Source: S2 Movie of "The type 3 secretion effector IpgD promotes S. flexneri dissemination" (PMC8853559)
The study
The authors infect monolayers of HT-29 human colonic epithelial cells with S. flexneri, a bacterium that moves by actin-based motility inside cells and can pass into neighbouring cells. They test what IpgD, a phosphatidylinositol 4-phosphatase delivered by the bacterium, does in this passage.

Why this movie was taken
It is one of the live recordings used to track individual bacteria at cell-cell contacts; wild-type bacteria were filmed in the same way. Here the bacteria are the ΔipgD deletion mutant carrying a CFP plasmid (shown blue/cyan). All HT-29 cells express a yellow fluorescent protein targeted to the plasma membrane (mbYFP, yellow). Single panel, spinning-disc confocal, one image every 2 min; the infection was imaged for 6 h and this clip's printed clock runs from 5:10:04 to 5:30:05 (h:min:s). Scale bar 3 µm. On-screen text marks the "Primarily infected cell" (lower centre-right) and the "Adjacent cell" (left).

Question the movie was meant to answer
What happens, over time, to a ΔipgD bacterium and the plasma membrane around it at the boundary between the infected cell and its neighbour?

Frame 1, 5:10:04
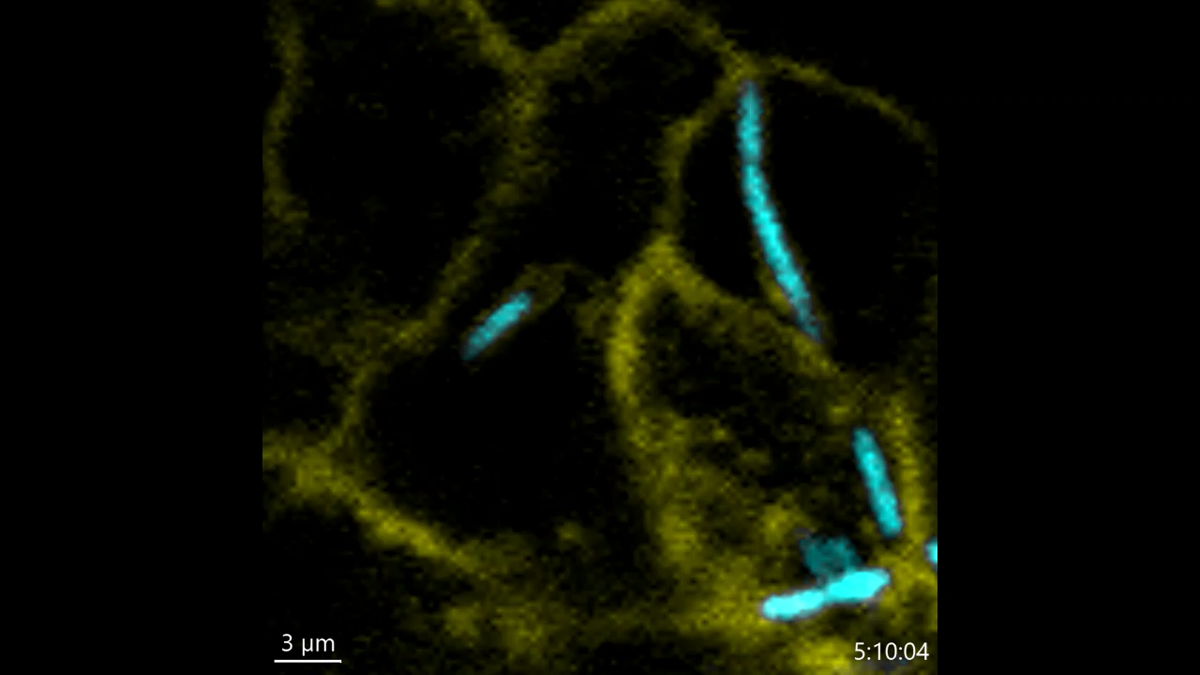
The system is an HT-29 epithelial monolayer being colonised from the inside by *Shigella*. Known from other work: cytosolic bacteria use IcsA at one pole to recruit N-WASP and Arp2/3, and the actin tail drives them into cell contacts. There a bacterium pushes out a membrane protrusion that the neighbour engulfs; this resolves into a double-membrane vacuole, which the bacterium must lyse to regain the cytosol and move again. IpgD, injected by type 3 secretion, alters host phosphoinositides. Its deletion lets the experiment ask which of these steps needs it, with mbYFP reporting the membrane around each CFP bacterium. Actin is not labelled, so motility has to be inferred from movement.

Infection is already established after five hours. The primary infected cell holds several bacteria, including a rod lying alongside its lateral membrane. At least one bacterium seems to have left already: a rod inside the adjacent cell is edged by mbYFP on both flanks, and this sleeve runs about 2 µm past its near pole, with a faint thread toward the three-cell corner. It is probably in an older protrusion or a vacuole; one optical section cannot tell which. A very long, curved bacterium or undivided chain, about 12 µm, lies in the third cell at that corner and is also edged by faint mbYFP, so it too may be membrane-bound.

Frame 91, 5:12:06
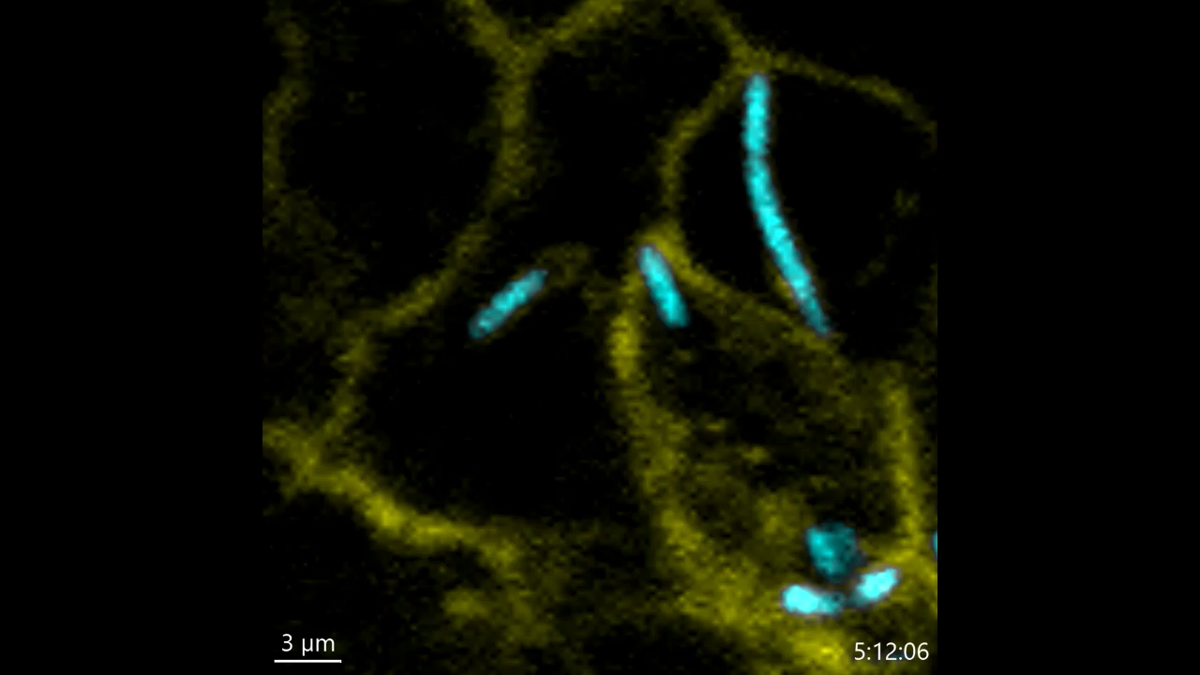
A ΔipgD bacterium has probably crossed the primary cell and reached its border with the neighbours, so loss of IpgD has not abolished movement. The annotated rod leaves the far lateral membrane, and a rod now sits at the opposite corner, about 13 µm away. If it is the same bacterium, its net speed is at least 6 µm/min, far too fast for diffusion and consistent with IcsA-driven actin propulsion. Its shorter profile could reflect tilt, and the 2-min gap leaves identity inferred.

Its front pole abuts mbYFP where the primary cell, the labelled adjacent cell and another neighbour meet. In other epithelial work, *Shigella* favours such tricellular contacts for spread (PMC3728924). No protrusion of this rod beyond the border is resolved yet.

The rod already in the adjacent cell moves less than 1 µm and is still wrapped in its mbYFP sleeve, and the edged long bacterium also stays nearly still. Confinement by membrane would explain why these two do not move like the annotated one. A gap now separates the two halves of the basal rod, either from division or because they tilted out of the section.

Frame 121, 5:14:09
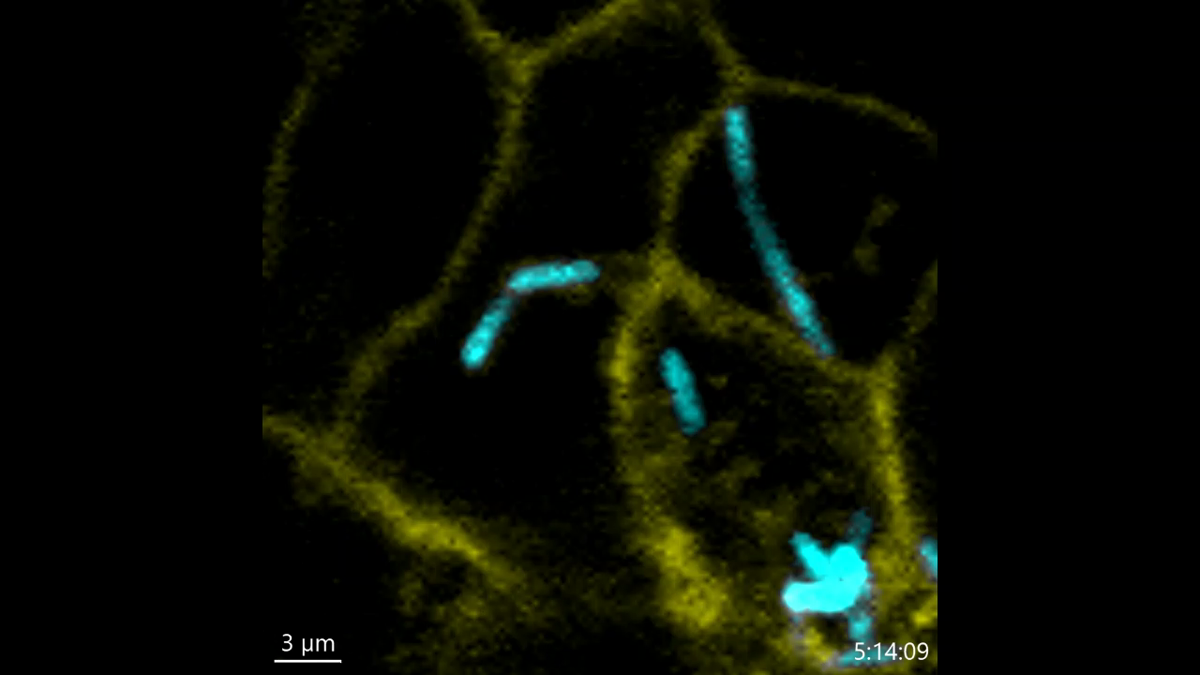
A ΔipgD bacterium is now in a plasma-membrane protrusion that enters the neighbour, and the authors label it so. A rod about 4.5 µm long lies just beyond the three-cell corner, edged by mbYFP on both flanks, and a pale-centred membrane tube runs from its rear pole back to the corner. Its far pole is about 6 µm from the corner. The rod seen at the corner two minutes ago is gone from there, so it probably pushed through, about 5 µm, with its actin tail.

Identity is not secure. A rod of similar length and tilt now lies 4–5 µm back inside the primary cell, with no mbYFP edge, as expected for a cytosolic bacterium. It could be the corner rod pushed back while another bacterium entered the tube. The authors' arrows, from the rod marked at 5:10 to this protrusion, favour the first reading.

The rod that was already sleeved in the adjacent cell stays in place and keeps its own mbYFP edge. It now lies end to end with the newcomer, so the bent pair is two bacteria, not one that grew. Whether they share a tube cannot be resolved where they touch.

The basal cluster gains rods too abruptly for division, so movement into the section is likely.

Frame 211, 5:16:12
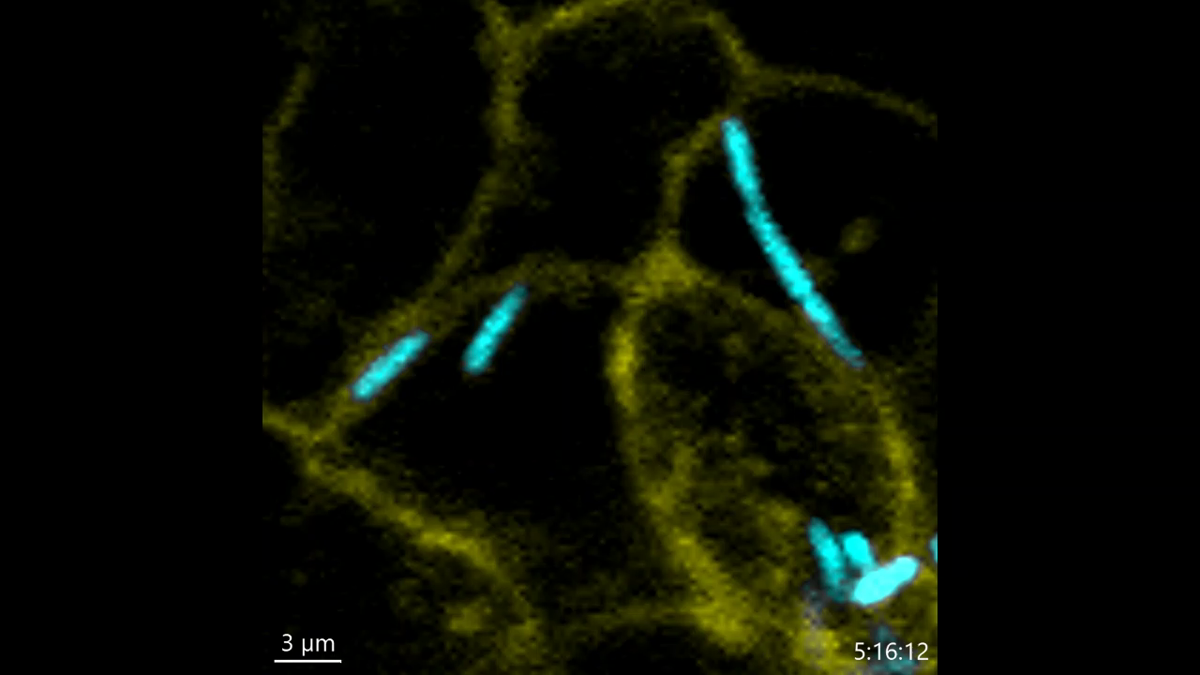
The protrusion is elongating fast, as the authors now label it: the ΔipgD bacterium has carried its far pole from about 6 to about 14 µm from the three-cell corner in two minutes. That is about 4 µm/min, a pace that fits continued actin-driven pushing against the membrane. Behind it a continuous mbYFP band, absent two minutes earlier, runs from the corner along the bacterium's path to its rear pole. This is best read as the tube connecting the bacterium to the primary cell, which a new cell border could hardly explain.

The tip has reached the far lateral side of the neighbour. There the rod merges with the border signal, so it is probably pressing its tube against that membrane.

The other rod in the neighbour shifts only about 0.5 µm and lies beside the tube, so it is very unlikely to be the one that ran. Its mbYFP edge is fainter than before but not absent, so it cannot be called free in the cytosol.

The rod that lay inside the primary cell has left the section, and its fate is unknown.

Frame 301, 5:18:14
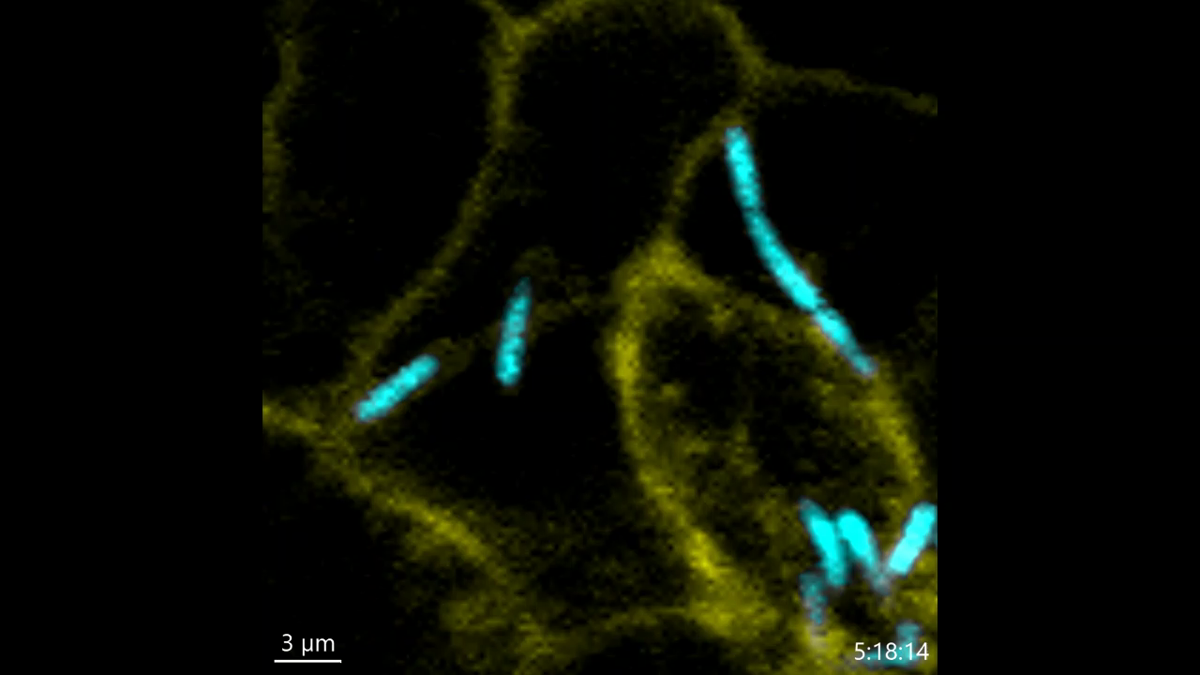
Elongation has stopped. The ΔipgD rod at the tip shifts only about 1 µm, mostly sideways, after its run of roughly 8 µm. It has probably reached the far side of the neighbour, where membrane tension or the border opposes further actin-driven pushing; fading propulsion would look the same.

The rod's rear part has come away from the lateral border, so its own mbYFP sleeve can be seen. The sleeve extends nearly 2 µm behind the rear pole, then thins to a patchy strand that passes the inner rod and reaches the three-cell corner. In other work a sleeved bacterium on a thin tether is the vacuole-like step before scission (PMC12165337), but here the thinning could also come from the stalk leaving the section. The strand shows no clear break, so scission is not shown.

The inner rod pivots and crosses this strand. It keeps a faint mbYFP edge, and a separate membrane loop runs from its near pole toward the corner, so it probably sits in a compartment of its own.

The long bacterium shows two clearer CFP constrictions separating units of about 4–5 µm, suggesting a dividing chain.

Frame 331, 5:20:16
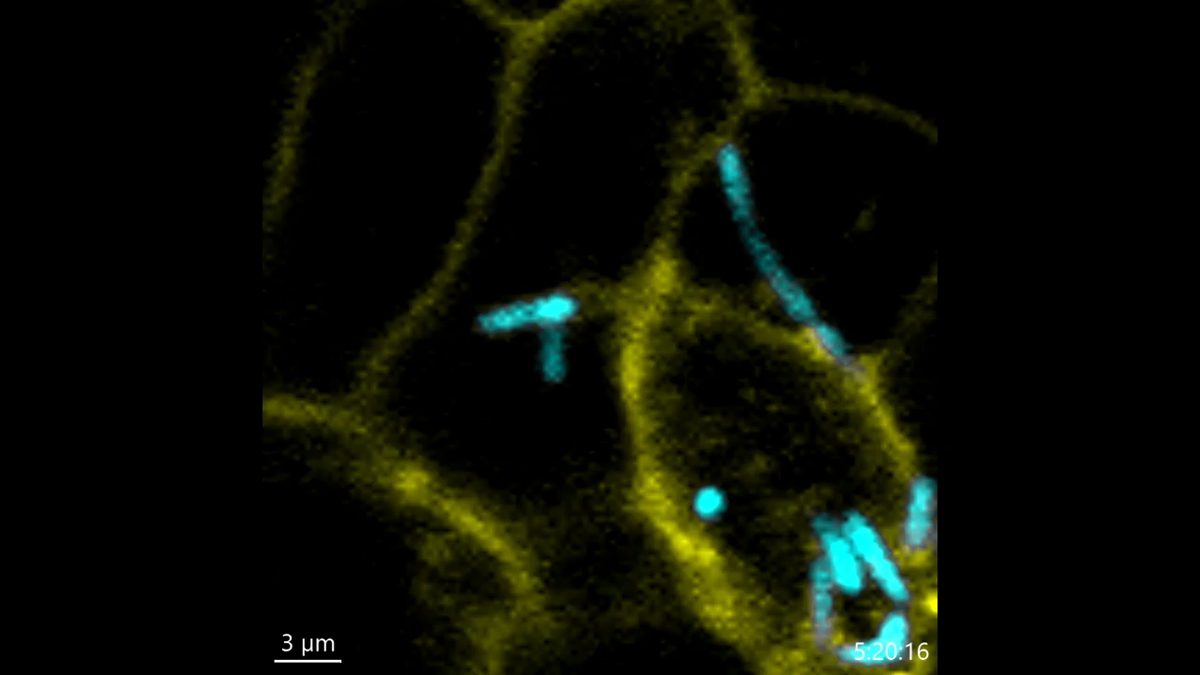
The protrusion has retracted quickly: the ΔipgD rod has left the far side of the neighbour, and two rods now touch near the three-cell corner. The authors mark the upper one as the retracting bacterium, and it is the one still edged by bright mbYFP with a short membrane band to the corner. It came back about 7 µm, or about 3.5 µm/min. The long strand to its former site has gone while ordinary borders persist, as expected if the tube shortened with it. No separate vacuole is resolved.

Membrane tension and cortical contractility probably pull the tube back once actin pushing weakens and scission fails. Renewed motility could also reverse a free bacterium, but would not readily explain the lost strand. Retraction suits a defect in resolving protrusions without IpgD, though wild-type protrusions in HT-29 cells sometimes collapse too (PMC4236203), so one event cannot show that.

The other rod lies partly under the first and is only faintly edged.

In the primary cell, a round CFP profile appears beside the lateral membrane, probably a rod seen end-on.

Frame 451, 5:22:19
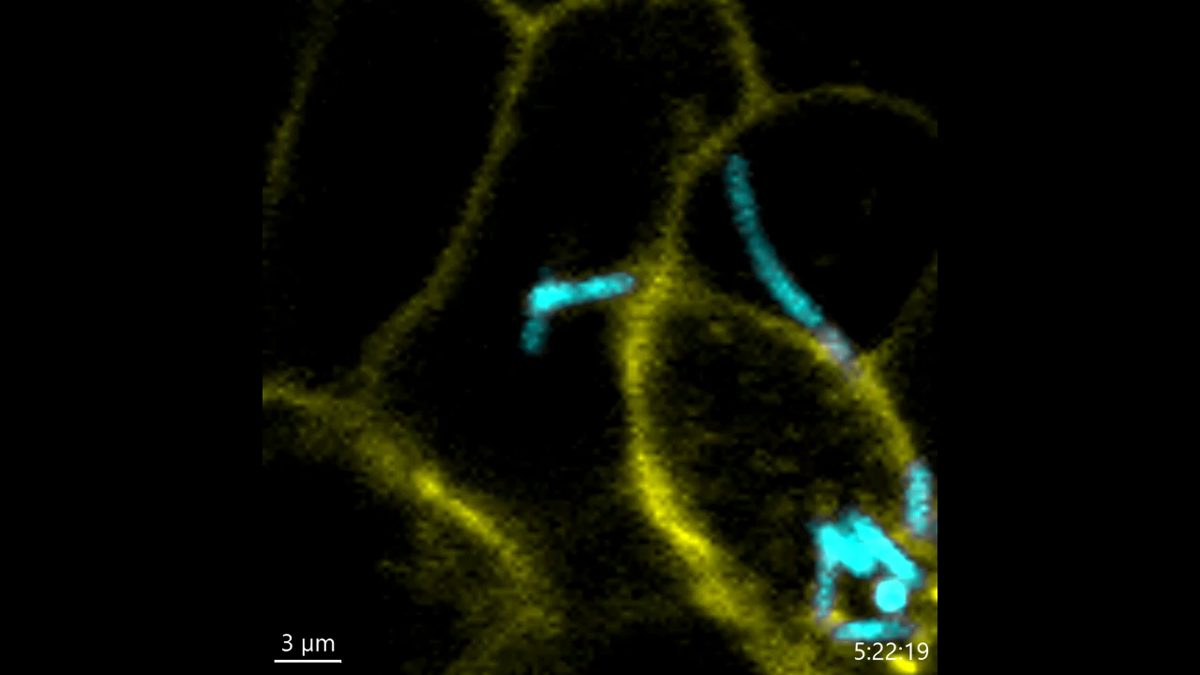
The protrusion carrying the ΔipgD bacterium keeps shortening and has now drawn its rod back to the primary cell's border. The rod moves about 2.5 µm lengthwise, and its rear pole now abuts the three-cell corner, occupying the gap bridged by the pale mbYFP band. mbYFP still edges it clearly, with no detached vacuole resolved.

At roughly 1.3 µm/min, this is slower than the earlier return of about 3.5 µm/min. The pull probably weakens as the tube's membrane is reabsorbed, though residual actin or crowding at the corner could also slow it.

The second rod does not follow: it shifts about 1 µm outward and now overlaps the opposite end of the retracting rod. It is therefore probably not in the same tube. A faint membrane patch beyond its upper pole matches the loop seen there at 5:18 and may be what is left of its own compartment, but the overlap hides most of the rod.

The round profile by the lateral membrane is gone. A similar one appears in the basal cluster, but whether it is the same bacterium is uncertain.

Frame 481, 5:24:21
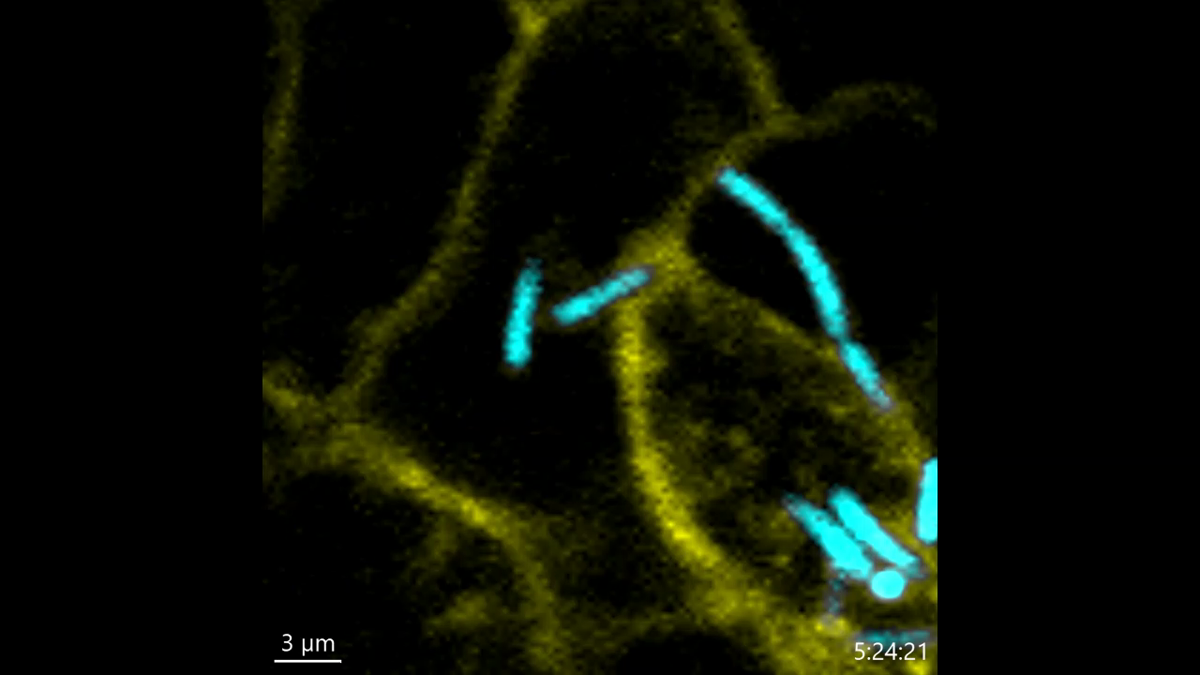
The protrusion is still drawing the ΔipgD bacterium back, but slowly. The rod advances only about 1 µm toward the primary cell, and its leading pole is now embedded in the mbYFP of the three-cell corner while most of its body still lies on the neighbour's side. Return has slowed from about 3.5 to 1.3 to about 0.5 µm/min, and since the borders near the corner hardly move, this slow step is the bacterium's own. The remaining membrane is probably short and broad, and the rod may have to squeeze through the junction's opening. No closed vacuole is resolved, so scission still seems not to have happened.

The second rod separates cleanly, leaving a gap of about 1 µm and remaining in the neighbour. Its mbYFP edge is now much weaker than at 5:10 although its CFP is brighter, and a faint membrane loop extends from its upper pole toward the corner. It may be losing its wrapping, or the membrane may lie out of the section.

The long bacterium reverses its curvature and slides about 2 µm along the lateral border at one end. This suggests a flexible chain being pushed or rolled, rather than making net progress.

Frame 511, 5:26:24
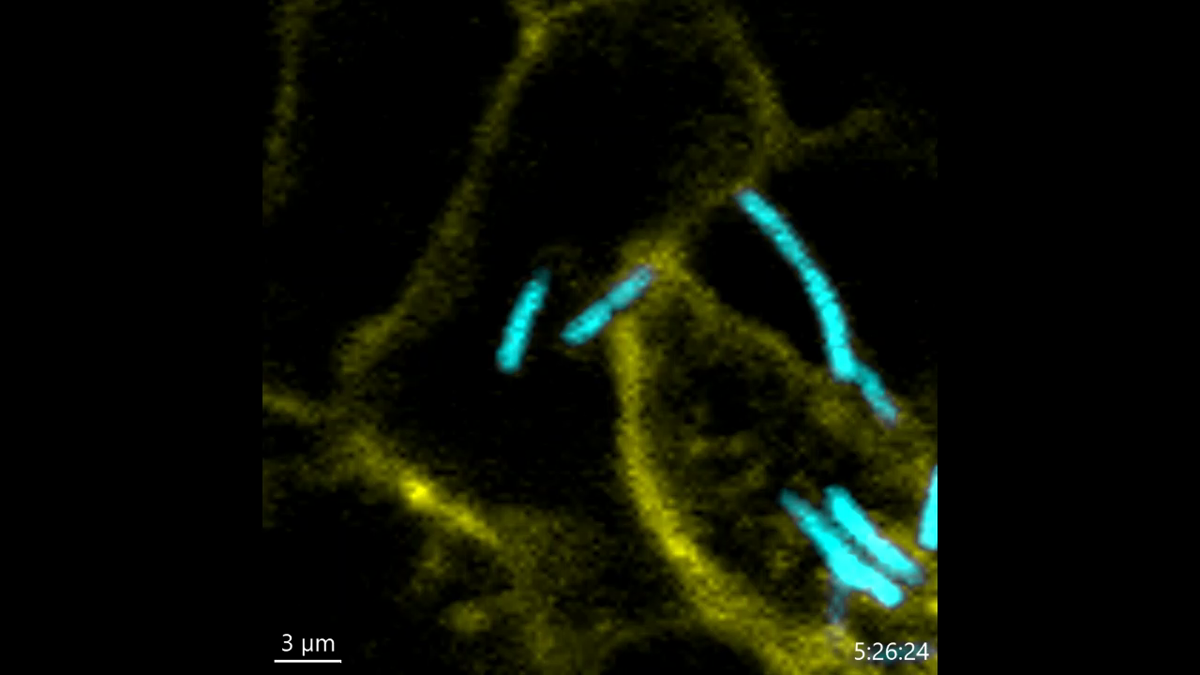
Retraction has almost stalled at the cell border, with the ΔipgD bacterium held by one pole rather than drawn through. Its inner pole stays embedded in mbYFP at the three-cell corner, while its outer end swings nearly 1 µm toward the primary cell's lateral membrane, a turn of roughly 15°. The corner itself shifts 0.3–0.4 µm in this interval; allowing for that, the rod gains only about 0.5 µm. The short remaining membrane neck probably acts as a hinge, with tension and shifting borders turning the rod. Most of its body still projects on the neighbour's side, edged by faint mbYFP, and no separate vacuole is resolved. Neither full return nor scission is therefore shown.

A narrowing near mid-length now divides this rod into units of about 2.5 µm. Septation has probably been under way for some time and would suggest continued growth in the protrusion, though uneven tilt could mimic it.

The second rod only pivots in place, again not following the retracting one, and the weak membrane loop at its upper pole persists. In the long chain, the last unit kinks and steps sideways at its constriction, suggesting daughters are separating there.

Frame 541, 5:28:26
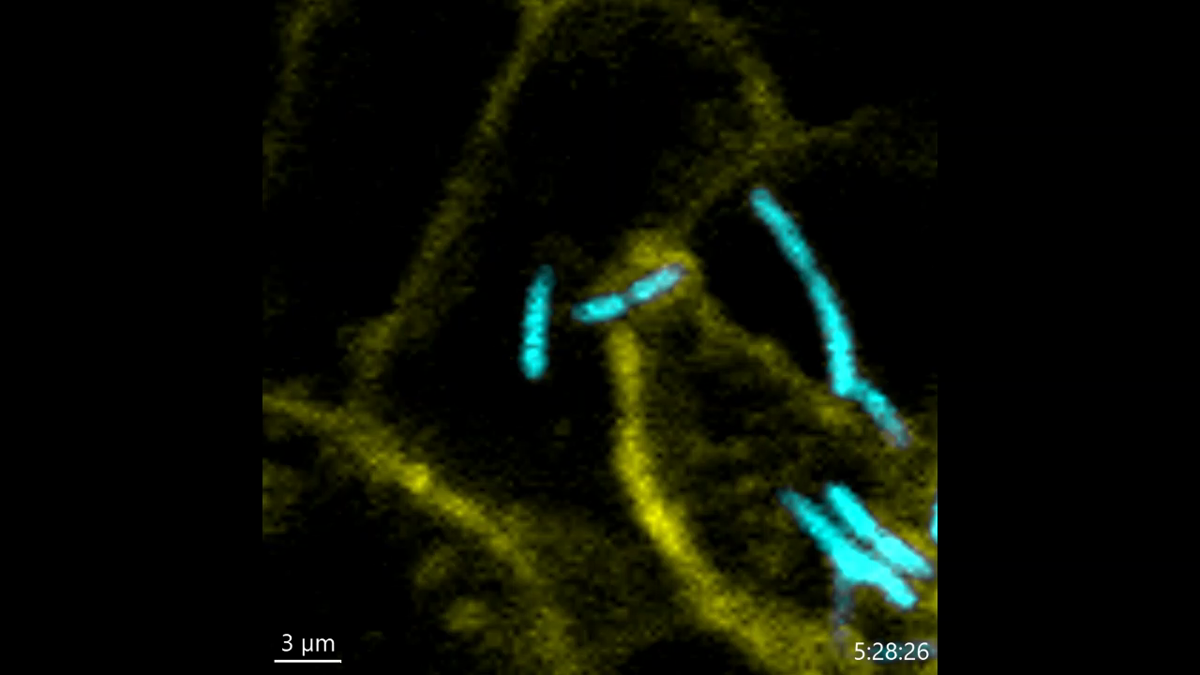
Retraction picks up again after the near-stall. The ΔipgD bacterium moves about 1 µm toward the primary cell, about 0.5 µm/min, while the borders around the corner stay still to within about 0.1 µm. Its inner half now crosses the line of the border, through the opening between the lateral membrane and the three-cell corner. mbYFP flanks this half and caps its pole, so it probably lies in the broad mouth of a shortened protrusion, which would remain open to the primary cytosol if never severed. The outer half still projects toward the neighbour, with no closed vacuole resolved; neither scission nor full return is shown.

The mid-length constriction is deeper, and the two units now bend about 15° across it. Flexing at this waist supports septation over uneven tilt. The membrane is therefore probably pulling on a dividing pair, whose jointed shape may help it turn through the opening.

The second rod pivots nearly parallel to the lateral membrane and stays in the neighbour, again uncoupled from the retraction. Its mbYFP edge remains weak, with the faint loop still at its upper pole.

